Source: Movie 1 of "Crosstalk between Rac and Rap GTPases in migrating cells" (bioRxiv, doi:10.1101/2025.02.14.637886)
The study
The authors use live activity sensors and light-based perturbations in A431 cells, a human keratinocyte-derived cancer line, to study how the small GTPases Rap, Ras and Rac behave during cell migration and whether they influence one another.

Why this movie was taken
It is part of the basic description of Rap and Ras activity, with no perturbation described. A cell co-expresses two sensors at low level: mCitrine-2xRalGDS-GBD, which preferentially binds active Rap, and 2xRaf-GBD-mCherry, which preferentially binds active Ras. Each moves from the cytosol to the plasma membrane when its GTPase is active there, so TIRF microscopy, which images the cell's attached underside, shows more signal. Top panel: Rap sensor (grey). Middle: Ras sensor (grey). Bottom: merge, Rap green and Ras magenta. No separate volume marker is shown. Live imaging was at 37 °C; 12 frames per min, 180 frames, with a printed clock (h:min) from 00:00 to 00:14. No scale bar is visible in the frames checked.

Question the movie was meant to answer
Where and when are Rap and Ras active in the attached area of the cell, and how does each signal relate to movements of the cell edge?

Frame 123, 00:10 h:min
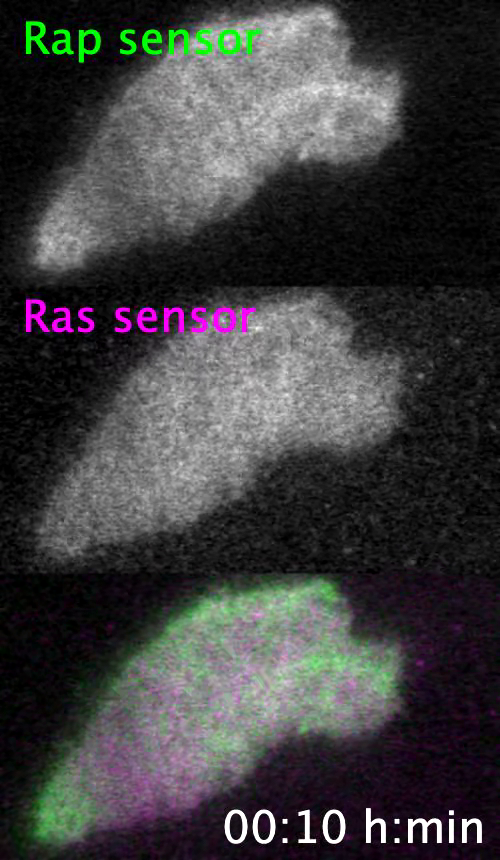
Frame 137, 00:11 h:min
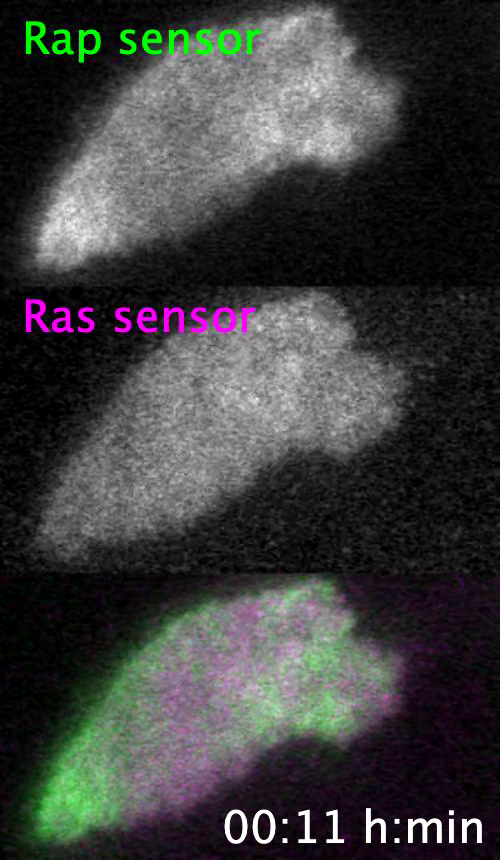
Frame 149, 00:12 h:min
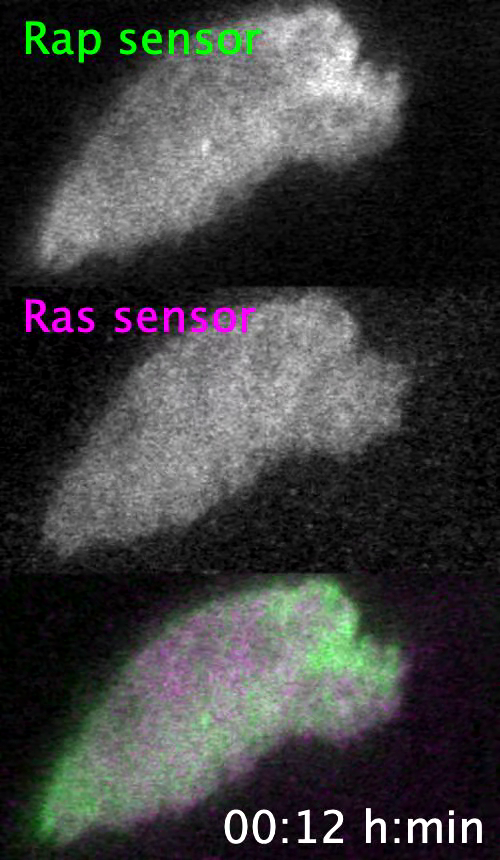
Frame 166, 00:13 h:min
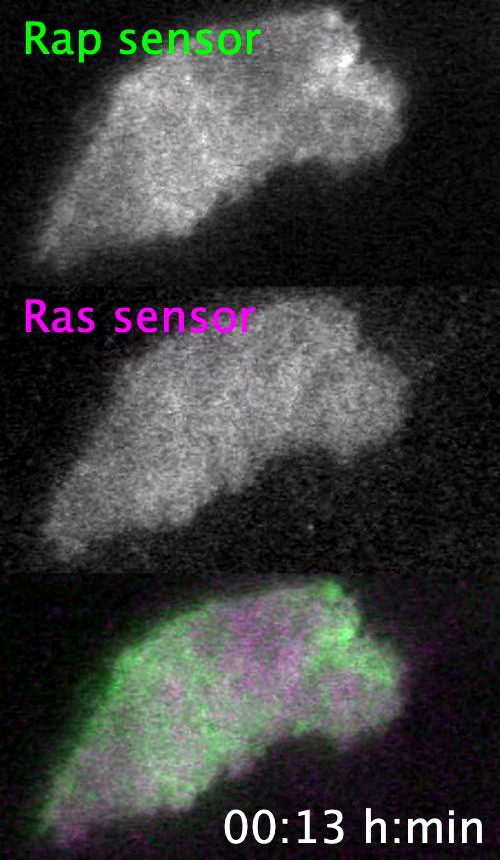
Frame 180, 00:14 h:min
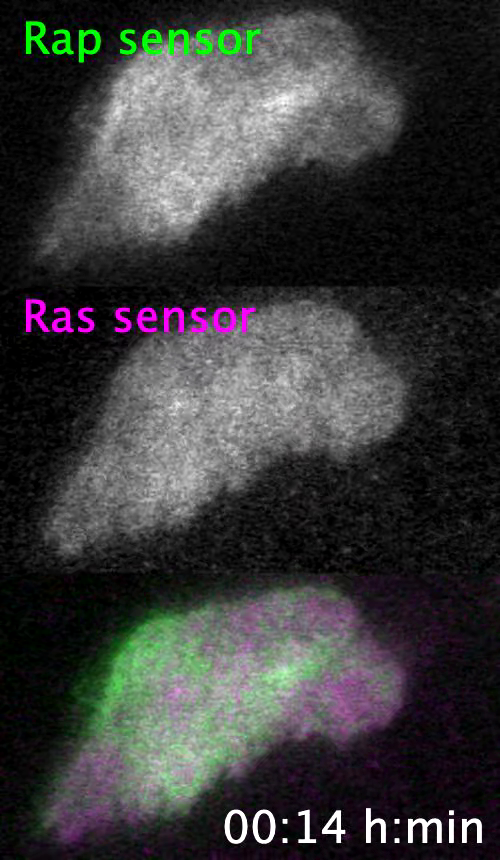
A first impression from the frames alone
Rap at the edge peaks after the edge has advanced, suggesting that Rap consolidates protrusion more than it starts it. Seen: the far flank's shoulder pushes out and its Rap becomes strongest afterwards (bright at frame 174, after advance begins near 164-169). Measurements in the earlier notes put the average edge Rap enrichment at about 13%, some 20-25 s after advance, with depletion after retraction and only 1-2% change in Ras. Known: Rac in earlier work peaks during protrusion with almost no delay, and Rap promotes integrin adhesion. Inference: Rac-driven protrusion or new adhesions could load Rap into fresh edge, placing Rap downstream in the crosstalk and perhaps in feedback on Rac. One cell gives correlation only.

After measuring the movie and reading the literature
Rap peaks after the cell edge advances
In this cell active Rap at the edge peaks about 20 seconds after the fastest advance, as the source paper already reports for many cells, but in the one event singled out Rap began to rise some 20-35 seconds before the edge moved, so the late peak does not show that Rap only follows and consolidates protrusion.

Two things count against a strong reading. My data do not show that Rap generally starts before the edge moves: over 12 events Rap came first in 8, tied in 2 and came later in 2, within chance. And Movie 1 has no Rac sensor, adhesion marker or perturbation, so cause is untested here.

The observation itself is right. Near the end of the movie the upper left flank of one A431 cell pushes out by about 2 um. I tracked the edge in the Ras channel so that brighter Rap could not move it. Edge speed peaks at frame 169, Rap at frames 173-176, and Ras stays flat. Over 83 edge lines Rap lags edge velocity by 20 s (r 0.29), with about 11% enrichment after advance and 8% depletion after retraction.

The late peak is seen in 4 of 4 cells with a Rap sensor and spontaneous protrusion (Movies 1-4), with loose lag values and a weak correlation in Movie 4; Rac peaks at zero lag in 2 of 2. In Movie 2 the volume marker also correlates late with velocity, but changes by only 2-3% against about 48% for Rap, and the Rap/volume ratio keeps the lag.

What the first reader missed is the start. At this shoulder, one event, Rap passed a quarter of its rise 20-35 s before the edge passed a quarter of its advance, under six definitions of the edge and in 12 of 12 adjacent lines. A slow pulse that starts early and decays late will peak late, so peak time cannot place Rap below Rac. In Movie 4, however, pooled Rap is lowest and Rac highest shortly before protrusion, so order may differ between cells.

The source paper already has the finding and its test. Fig 2 plots the delay in 19 cells (65 s and 112 s), and Fig 1c apparently marks this same event. The authors consider Rap downstream of Rac, then find that recruited Rap1a activates Rac while PA-Rac1 does not raise Rap. Movie 5 shows the first in one cell. In Movie 6 new area is on average dimmer in Rap than the cell, although some patches are bright. The authors keep a stabilising role, supported by smaller attached area after Rap1a knockdown, so that half of the interpretation is partly supported; 'more than it starts it' and 'downstream' are not. Earlier work in which Rap1 activation both induced protrusion and reduced retraction fits both roles.

New here is only the onset timing of one event.

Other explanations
1. Rac-driven protrusion loads Rap. For: late Rap in 4 of 4 cells; Rac at 0 s in 2 of 2; Rac-first pooled order in Movie 4. Against: Rap first at the shoulder (1 event); PA-Rac1 does not raise Rap (paper); Movie 6 new area averages 0.52-0.92 of cell mean (1 cell), although this ratio rises and some right-edge patches are bright, with no volume marker. About 10% as the main cause.

2. New adhesions switch Rap on or prolong it. For: plausible; adhesion role of Rap known. Against as trigger: shoulder Rap rises together 0-8 um deep before advance. Needs an integrin or adhesion test, which cannot be run here. About 15% as contributor to the late phase.

3. Gradual settling on the glass or volume change. For: the Movie 2 volume marker also correlates late with velocity (r 0.46 at +30 s; r 0.31 at +180 s in the rerun). Against: that marker changes only about 2-3%, versus about 48% for Rap, and the ratio keeps the lag; Movie 3 volume and control panels show no before/after asymmetry; shoulder Ras is flat. Neither is a true membrane marker. About 4%.

4. Broad basal pulses meet the edge by chance. In 210 of 309 edge Rap peaks a protrusion occurred within about the prior 60 s, 68% against 56% by chance; peaks on adjacent lines are not independent, so significance is untested. No travelling wave resolved. About 20%, not excluded.

5. Thin early protrusion missed. An absolute Rap threshold shortens the 10% lead to 5 s but leaves 20 s at 25%. About 15%.

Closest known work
Nearest: the source preprint 10.1101/2025.02.14.637886 (opened). Same late Rap, same cell in Fig 1, plus causal tests. Differs: pooled lag 65-112 s, here 20 s in one cell. Left as new: only the onset timing of one event, and the paper already says Rap can precede protrusion.
PMC10724141 (opened): same group, A431, same analysis; Rac enrichment at about 0 s, Arhgef11/12 later, Rho last. Rap not its subject in the passages read.
PMC3507925 (opened): Epac/007 activation of Rap1 induces protrusion along the whole edge and reduces retraction, so both start and stabilisation; no timing of endogenous Rap in the passages read.
PMC3675359 (opened): Dictyostelium active RapA raises Rac; GxcC binds active RapA. Same Rap-to-Rac direction, other organism.
PMC11928058 (search result only, a check, not opened): talin promotes Rap1 activity in endothelial cells, a possible adhesion-dependent route.

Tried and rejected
General onset lead of Rap: within shift null over 12 events, not claimed. Travelling Rap wave into the shoulder: onsets at all depths within 2 frames. Settling or volume: small marker change, ratio keeps the lag. Bleaching: Ras corrected; Rap normalised to cell mean or Ras keeps the 20 s lag. Rap-based edge: same lag for Rap. Precise lags for Movies 2-4: rejected as unreliable, since they come from merged, compressed panels, depend on segmentation (Movie 2: 40 or 80 s) or sit near the window limit (Movies 3, 4). Movie 3 control-sensor lags were inconsistent between halves, as expected of noise; the Movie 3 Ras sensor also peaked late (+170 s, asymmetry 0.105), in keeping with the weak Ras trend in Fig 2o.

